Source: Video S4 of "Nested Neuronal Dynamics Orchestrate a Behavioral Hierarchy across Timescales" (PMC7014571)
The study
The authors track posture in crawling C. elegans, image neuronal activity and manipulate neurons, to ask how movements on different timescales are coordinated.

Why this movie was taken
On food, worms switch spontaneously between low-speed dwelling and high-speed roaming. Young adult hermaphrodites, lite-1(ce314) background (reduces light responses), about 20 per arena, crawl on agar with OP50 bacteria at 21% oxygen. Assays were filmed at 10 frames per s under red light, without fluorescence. Top: the tracked worm, scale bar 0.4 mm; other worms may enter the crop. Bottom: its posture kymogram, time in seconds (0 to about 95) against 24 body angles, head (1) to tail (24). Red and blue are opposite bend directions (scale -0.4 to 0.4 rad); dorsal and ventral are not distinguished in these assays. Purple and orange bars label dwelling and roaming; arrowheads mark head-cast pairs. Head-casts are head bends that end before mid-body; propagated-bends travel on towards the tail.

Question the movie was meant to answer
How do body bending and the types of head bend compare between dwelling and roaming?

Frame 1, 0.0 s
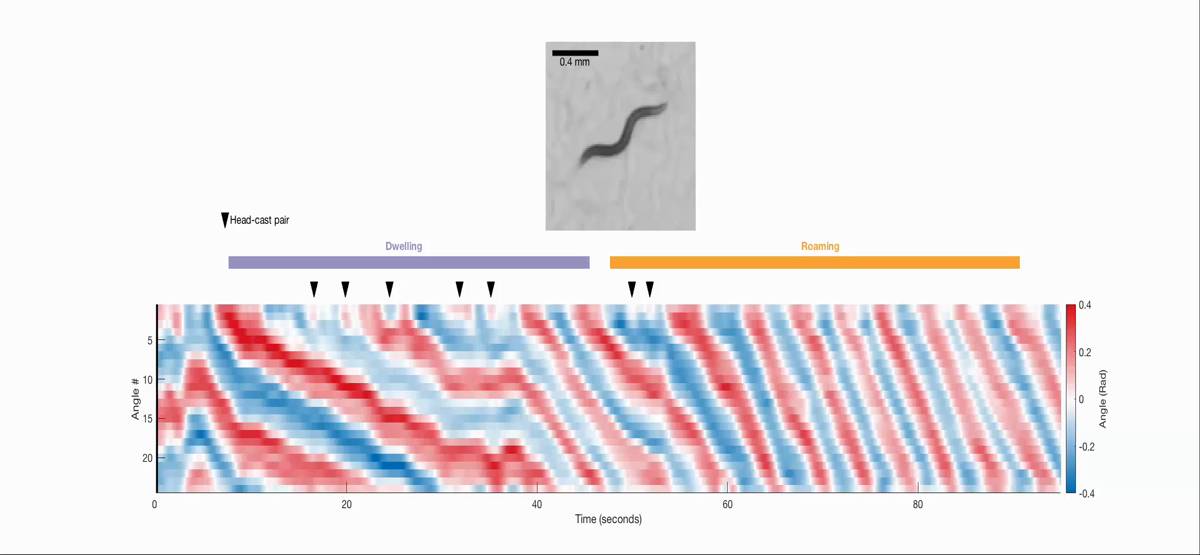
The system is one young adult hermaphrodite crawling on a bacterial lawn. Its dorsal and ventral body-wall muscles contract in antiphase, driven by excitatory cholinergic and inhibitory GABAergic motor neurons, while the cuticle and pressurised body cavity provide restoring force. From other work, head motor circuits start each bend, and proprioceptive coupling between motor neurons helps pass it tailward, pushing the worm forward. A head bend can either enter this travelling wave or end before mid-body as a head-cast. The experiment asks how this choice, and the wave itself, changes between dwelling and roaming.

The worm now holds a shallow S, with neighbouring regions bent in opposite directions, the posture of an undulating crawler. A still cannot show its speed, and time zero precedes the scored dwelling bout.

The kymogram, already complete, previews the recording. Bands briefly tilt headward at about 3 s, probably a short reversal. During dwelling, bends creep tailward over tens of seconds and nearly stall at about 30-38 s, while the head makes small bends of its own at the marked head-casts. The wave speeds up before the roaming bar begins; two head-cast pairs follow early in roaming, then steep, regular bands show rapid head-to-tail propagation.

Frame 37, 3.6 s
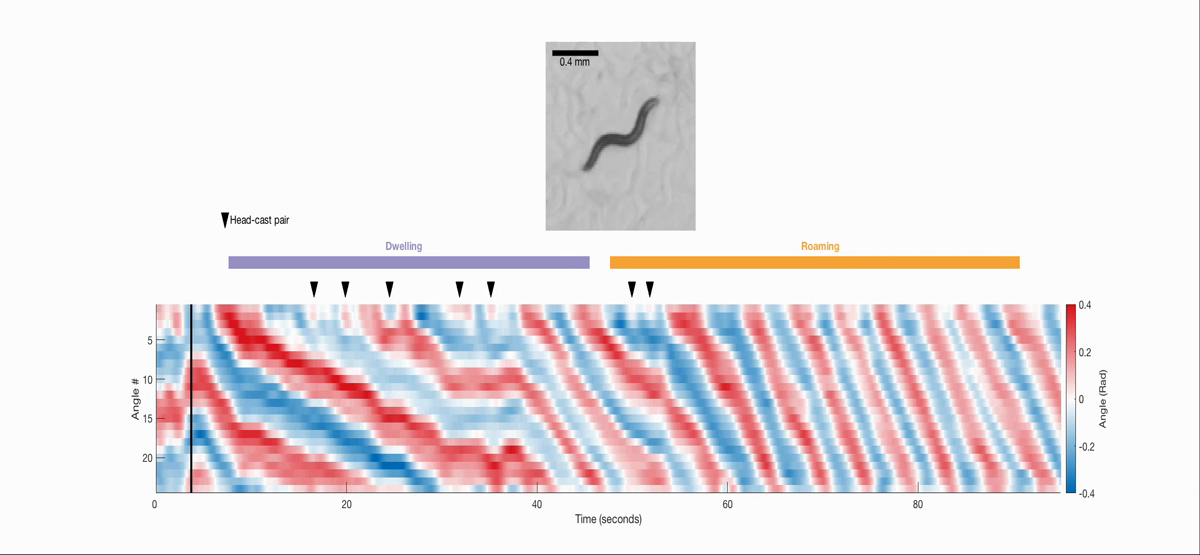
The worm first pauses with its body wave nearly stalled, then switches to a brief reversal. For about the first 2.4 s the mid-body bends hold their place while the tip of the head flicks from side to side. The head muscles can therefore bend without a matching wave in the trunk, although these early movements fall outside the scored bout and carry no head-cast marks.

Between about 2.4 and 3.6 s, the posture changes along the whole body. The tail end bends into a new curve, and the mid-body bend shifts headward by four to five body angles, about a third of a wavelength. Tail-to-head propagation pushes a worm backward, and the worm does back up by about 0.19 mm over the lawn, which confirms the reversal inferred earlier from the kymogram.

In other work, backward crawling uses command interneurons such as AVA and the A-type motor neurons, whereas B-type motor neurons drive forward waves (PMC5780044). A switch between these circuits is the probable cause here, but neuronal activity was not recorded in this movie.

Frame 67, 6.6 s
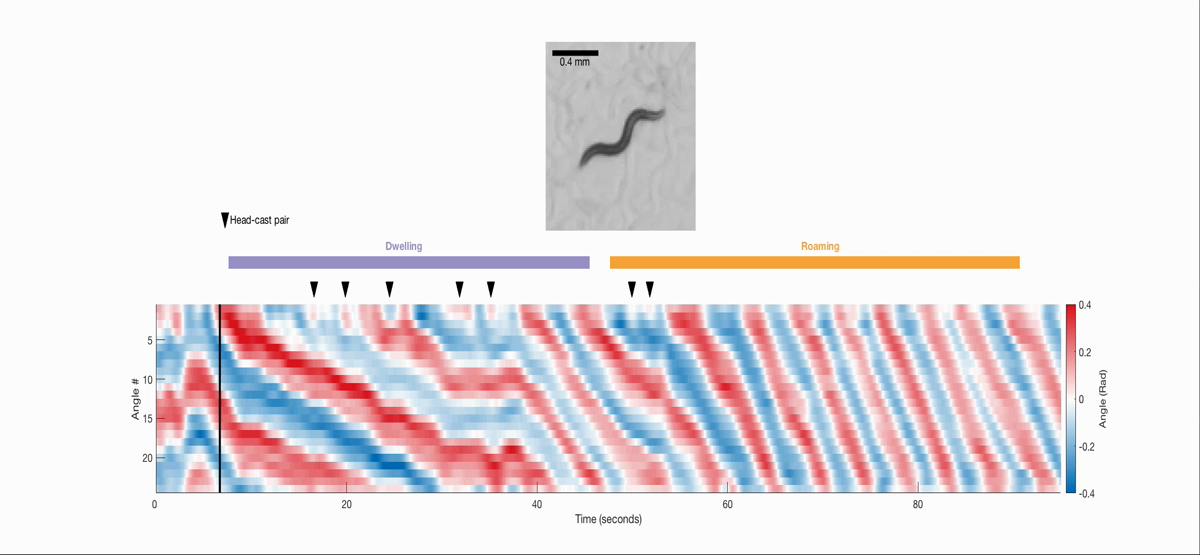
The worm ends its reversal, pauses, and restarts forward crawling. From 3.6 s to about 5 s the trunk bends stay almost fixed. They then travel tailward: the mid-body bend, near angle 10 during the pause, reaches about angle 13-14 by 6.6 s, undoing most of the headward shift of the reversal and carrying the worm forward by about 0.13 mm. That is about two angles per second, much faster than the slow creep that the kymogram shows during dwelling.

The bend held in the head and neck deepens and moves into the anterior body, while the nose tip begins to turn the opposite way. The head bend thus joins the trunk wave as a propagated-bend, rather than ending as a head-cast. Control has probably passed back from A-type to B-type motor neurons, with stretch feedback in the B-type cells helping each region follow the one ahead. The dwelling bar begins only at about 7.7 s, so a brief forward wave precedes the scored bout.

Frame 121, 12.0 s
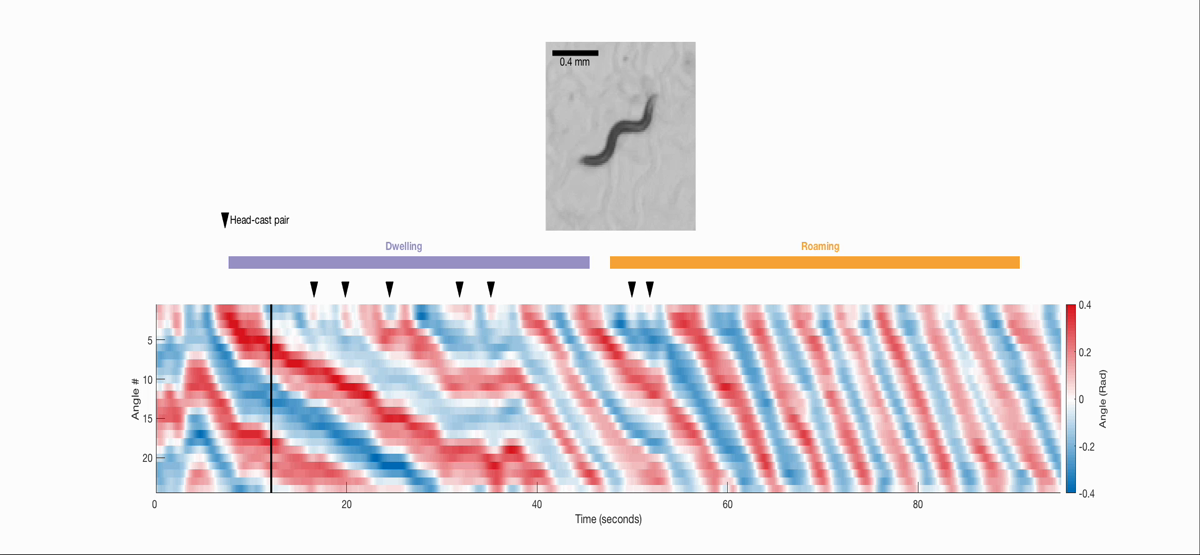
The worm carries its forward run just over a second into the scored dwelling bout, then almost stops at about 9 s while keeping its body bent. The new head bend reaches about angle 4-5 by 9 s, turning the head sharply relative to the neck, but moves only about two angles further by 12.0 s, and the worm hardly advances over the lawn between 9 and 11 s. The mid-body and posterior bands flatten at about the same time, so the slowdown involves the whole wave rather than a block at the neck. Because the bends remain deep, the body-wall muscles are probably still holding tension while the pattern advances more slowly.

This head bend is following the trunk wave as a slow propagated-bend. From about 11.5 s the nose bends the opposite way, but no head-cast pair is marked yet.

A weaker forward drive to the B-type motor neurons could explain the slowing. In other work, serotonin promotes dwelling on food, whereas PDF neuropeptide signalling promotes roaming (PMC10752585); this movie tests neither.

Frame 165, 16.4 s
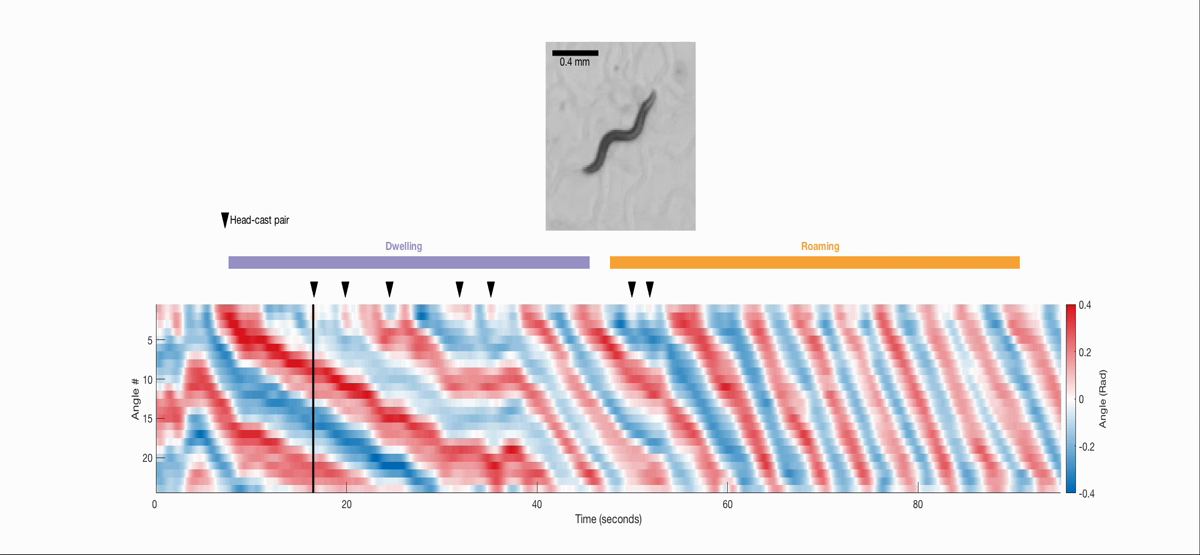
The dwelling worm keeps crawling forward very slowly while its head begins to move on a faster rhythm than its trunk. The deep bend moves only from about angle 6 to angle 9, roughly 0.6 angles per second and under a third of the earlier forward-wave speed. The tail hook opens as the wave shifts backward. Marks on the lawn slip tailward past the worm by roughly 0.1 mm, so the slow wave still gives some thrust.

Over the same few seconds, the nose's opposite bend fades, partly returns near 15 s and nears straight by 16.4 s, just as the first head-cast pair is marked. These changes stay within about the first three or four angles, with no matching reversal in the trunk.

Head motor neurons such as SMD, which is required for head bending in other work (PMC6010301), and RMD are probably cycling the head muscles while trunk motor neurons hold a slower pattern. Such small bends could let the worm sample its surroundings without travelling far.

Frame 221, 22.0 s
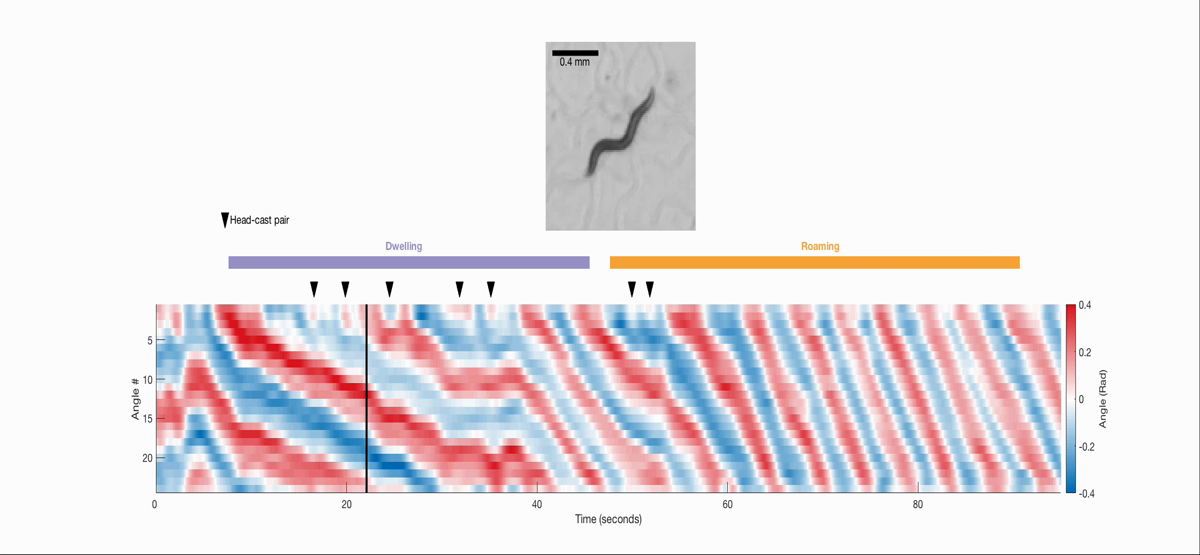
The dwelling worm keeps its slow forward wave going while its head completes another fast side-to-side cycle. The deep bend creeps from about angle 9 to 12, roughly 0.5 angles per second, and the posterior bend behind it is running off the tail, so the tail tip swings round. Lawn marks slip tailward by about 0.11 mm, close to what the wave's travel along the curved body would give, suggesting that the worm follows its own track with little slip.

At the nose, a weak bend gives way near 20 s to a brief opposite bend, marked as the second head-cast pair. It relaxes within about a second and never passes the neck. Behind it, however, a shallow bend opposite to the deep one strengthens around angles 3-7 and joins the trunk wave. The trunk may thus be filtering its input, following sustained head bends but not brief ones, perhaps through slow stretch feedback. By 22.0 s the nose is just starting another turn.

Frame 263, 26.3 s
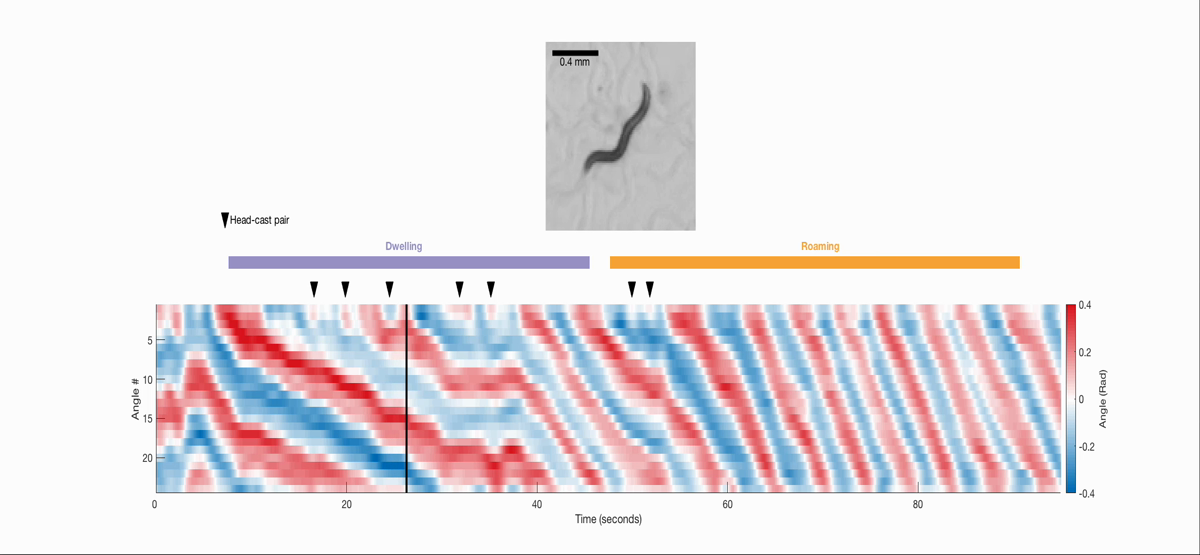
The dwelling worm advances its trunk wave in a short step and then nearly halts it, while the head goes on bending. From 22.0 to about 24 s the deep mid-body bend moves from around angle 11-12 to 14-15, then stays near 15. The bend behind it, near angle 21, also stalls. The lawn slips tailward by about 0.1 mm, mostly during the step, so thrust follows the wave.

During the stall, the head makes its third marked head-cast pair. The head bends to one side, the nose tip straightens and weakly reverses for about a second near 24.5 s, then curls back by 26.3 s. The neck keeps its original bend around angles 4-5 throughout, so the cast rides on a slower bend. This fits the filtering idea: brief tip movements fade while the sustained bend persists.

Separate fast and slow activity in head motor neurons such as SMD and RMD could produce this layering. A pause in B-type drive could explain the stall, but one coincidence cannot show that casting causes it.

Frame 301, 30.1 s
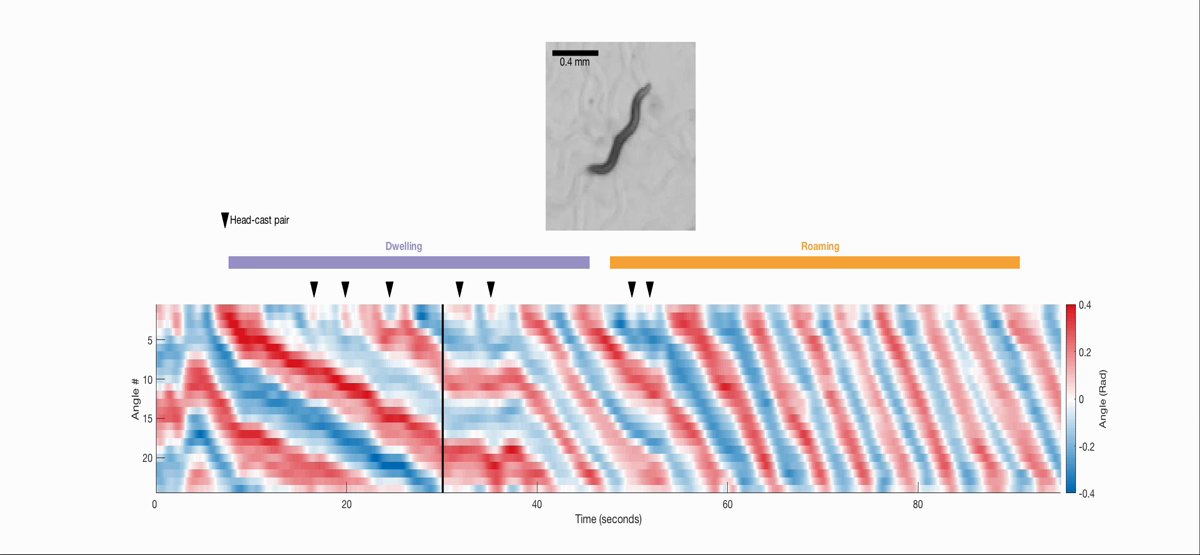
The dwelling worm ends its near-stall with another short forward advance, this time joined by a propagated head bend. The head, curled to one side at 26.3 s, swings to the other, and the opposite bend is strongest at the nose near 28 s. It weakens at the tip but continues into angles 3-6 by 30.1 s, with no head-cast mark. The bend ahead of it in the wave moves from around angle 4-5 to 9-10, the mid-body bend moves from 15 to about 18-19, and the posterior bend runs off the tail. The lawn slips tailward by about 0.14 mm.

At about 1 angle per second or a little more, this is faster than the earlier dwelling creep. By 30.1 s the bands are flattening again, so this dwelling bout mixes brief advances with pauses.

Renewed B-type motor neuron drive probably advances the trunk. Head and trunk change almost together, so the head swing could trigger the advance, or both could follow a shared forward command.

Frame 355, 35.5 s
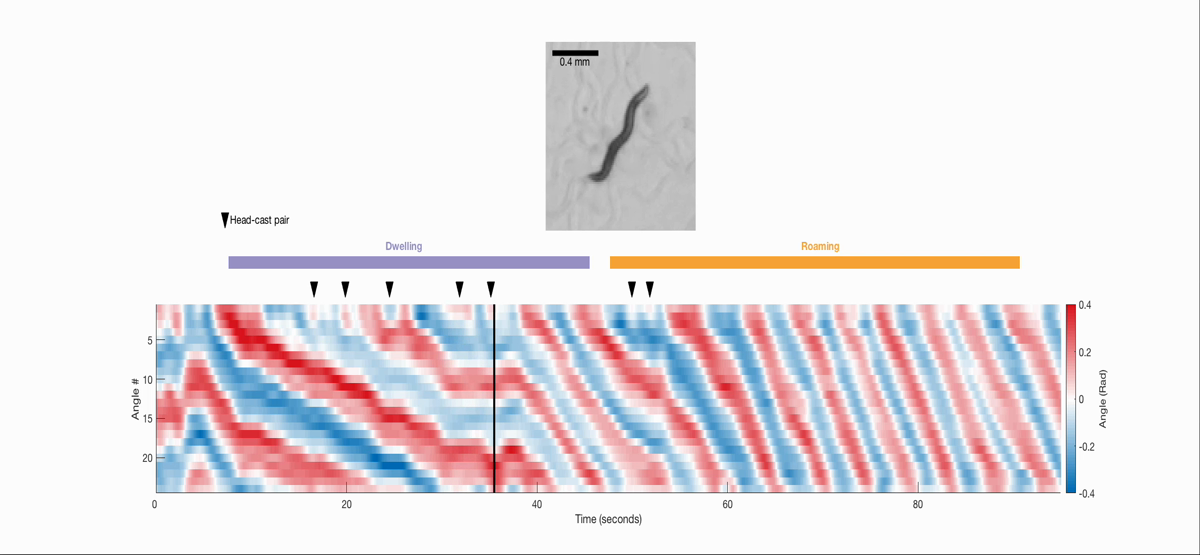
The dwelling worm now nearly stops its trunk wave while its head keeps casting, the clearest separation of the two so far. From about 31 s the neck bend stays near angles 4-6, the next bend near 10-11 and the opposite one near 15. The lawn slips tailward by no more than about 0.1 mm overall, so the worm gains little ground.

The nose makes a weak bend opposite to the neck, swings back near 33-34 s, then returns close to straight around 35 s. These movements fall at the fourth and fifth marked head-cast pairs, and neither passes the neck. Casting therefore needs no advancing trunk wave, and these brief bends do not restart one, which weakens the simple idea that any head swing triggers an advance.

SMD/RMD-type head circuits probably remain rhythmic while forward drive to B-type neurons is low. Muscle tone may hold the trunk bends, but a relaxed body resting in its agar groove could also keep that shape. The tail bend deepens near 35 s without a matching mid-body shift, suggesting a local tail adjustment.

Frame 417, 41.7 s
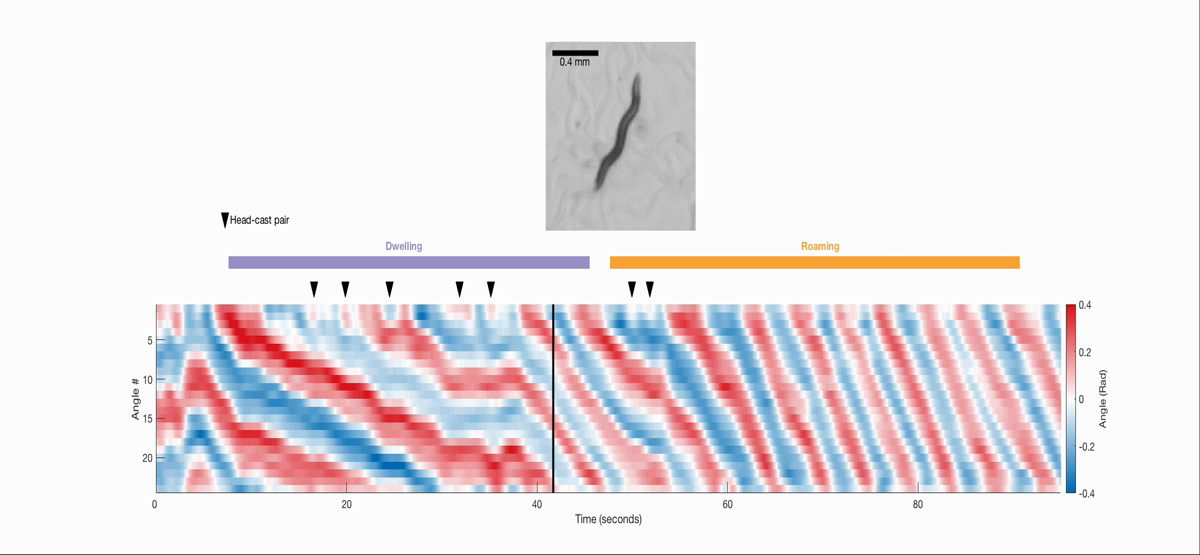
The dwelling worm first backs up slightly, then restarts its forward wave and sends a head bend into it. From about 36 to 38 s the trunk bends shift headward by about one angle and the tail bend by about two. Lawn marks move slightly headward too, so the change is no longer confined to the tail.

From about 38 s all bands tilt tailward. The mid-body bend moves from around angle 10-11 to 15, the posterior bend runs off the tail, and the tail straightens. A head bend starting at the nose near 38 s reaches about angle 5 by 41.7 s, as the nose begins turning the other way. No head-cast is marked, so this is a propagated-bend.

At roughly 1.3 angles per second, the wave is about twice the earlier creep, with shallower bends. Stronger forward drive to B-type neurons, after a weak backward command, is the probable cause. It rises before the dwelling bar ends, perhaps because scoring averages speed over time.

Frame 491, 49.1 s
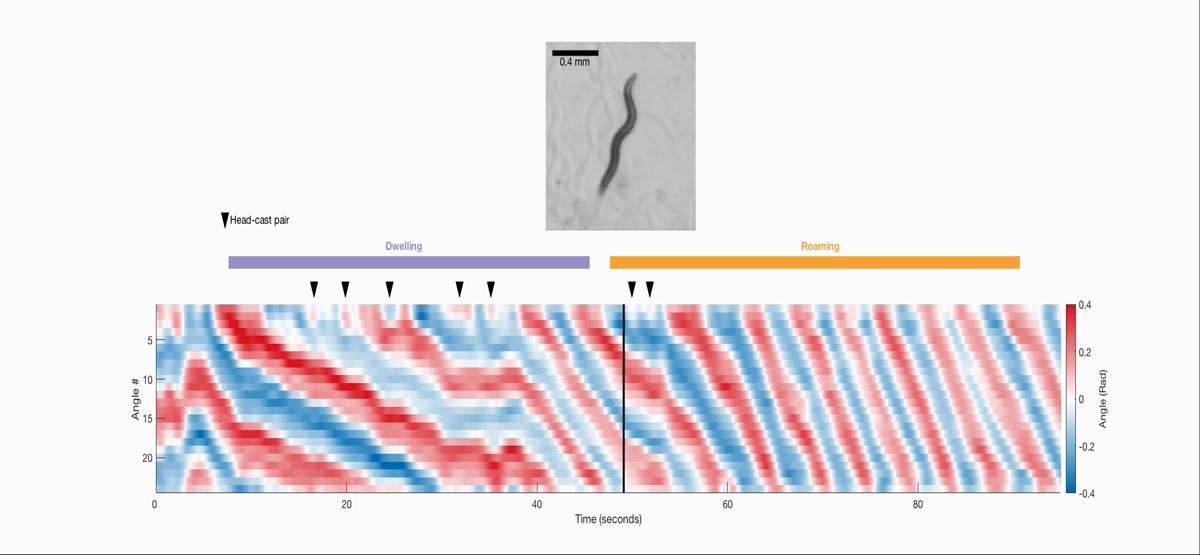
The worm makes its transition from dwelling to roaming, sustaining forward crawling while its head bends feed into the trunk wave. The propagated-bend near angle 5 at 41.7 s reaches about angle 18-19 by 49.1 s. This averages roughly 1.8 angles per second, three or more times the early dwelling creep. The bend ahead of it runs off the tail near 46 s, and lawn marks slip tailward by roughly half a body length, so the wave gives real thrust with little slip.

Behind it, the head swings one way near 43 s, the other near 45-46 s, and back by about 48 s. The first two swings pass the neck without a head-cast mark, suggesting that head and trunk now share one rhythm, with a cycle of about 5-6 s. The bends are shallow and crowded: opposite bends sit only about five angles apart, against six to seven in the first 15 s of dwelling. The worm is thus speeding up by cycling faster, over a shorter wave. Stronger, sustained drive to B-type motor neurons would explain the coupling.

The roaming bar begins near 48 s with no jump in speed; instead a deep bend builds behind the nose and the trunk bands start to flatten towards 49 s.

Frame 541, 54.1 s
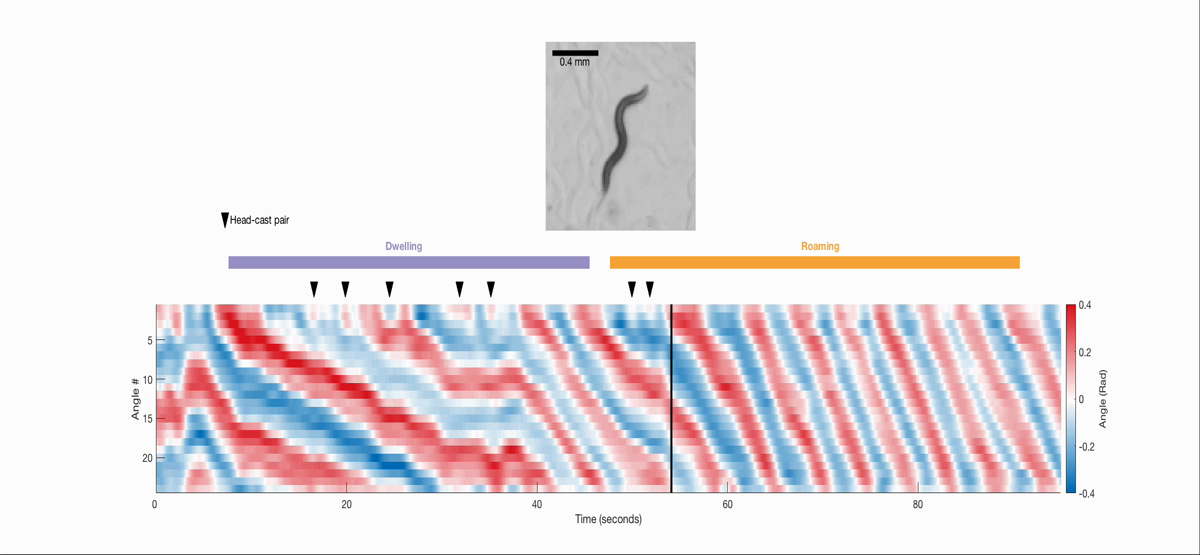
The roaming worm briefly slows its trunk wave, casts its head twice, then resumes faster crawling. From 49.1 to about 53 s, the neck bend stays near angles 4-5, and the mid-body bend creeps only from about angle 8 to 11. At the marked casts near 50 and 52 s, the nose briefly straightens without reversing the neck bend. Casting is thus not exclusive to scored dwelling, but both roaming casts coincide with a dwelling-like slow wave.

From about 53 s, the trunk bands steepen. The neck bend deepens until the head turns almost crosswise at 53.3 s, then travels tailward as a propagated-bend while the nose swings the opposite way. The mid-body bend reaches about angle 13-14 by 54.1 s. This again fits a trunk that ignores brief nose movements but follows the sustained neck bend.

A brief dip, then recovery, in forward drive to B-type neurons probably explains the sequence. The roaming label evidently tolerates a short slowdown.

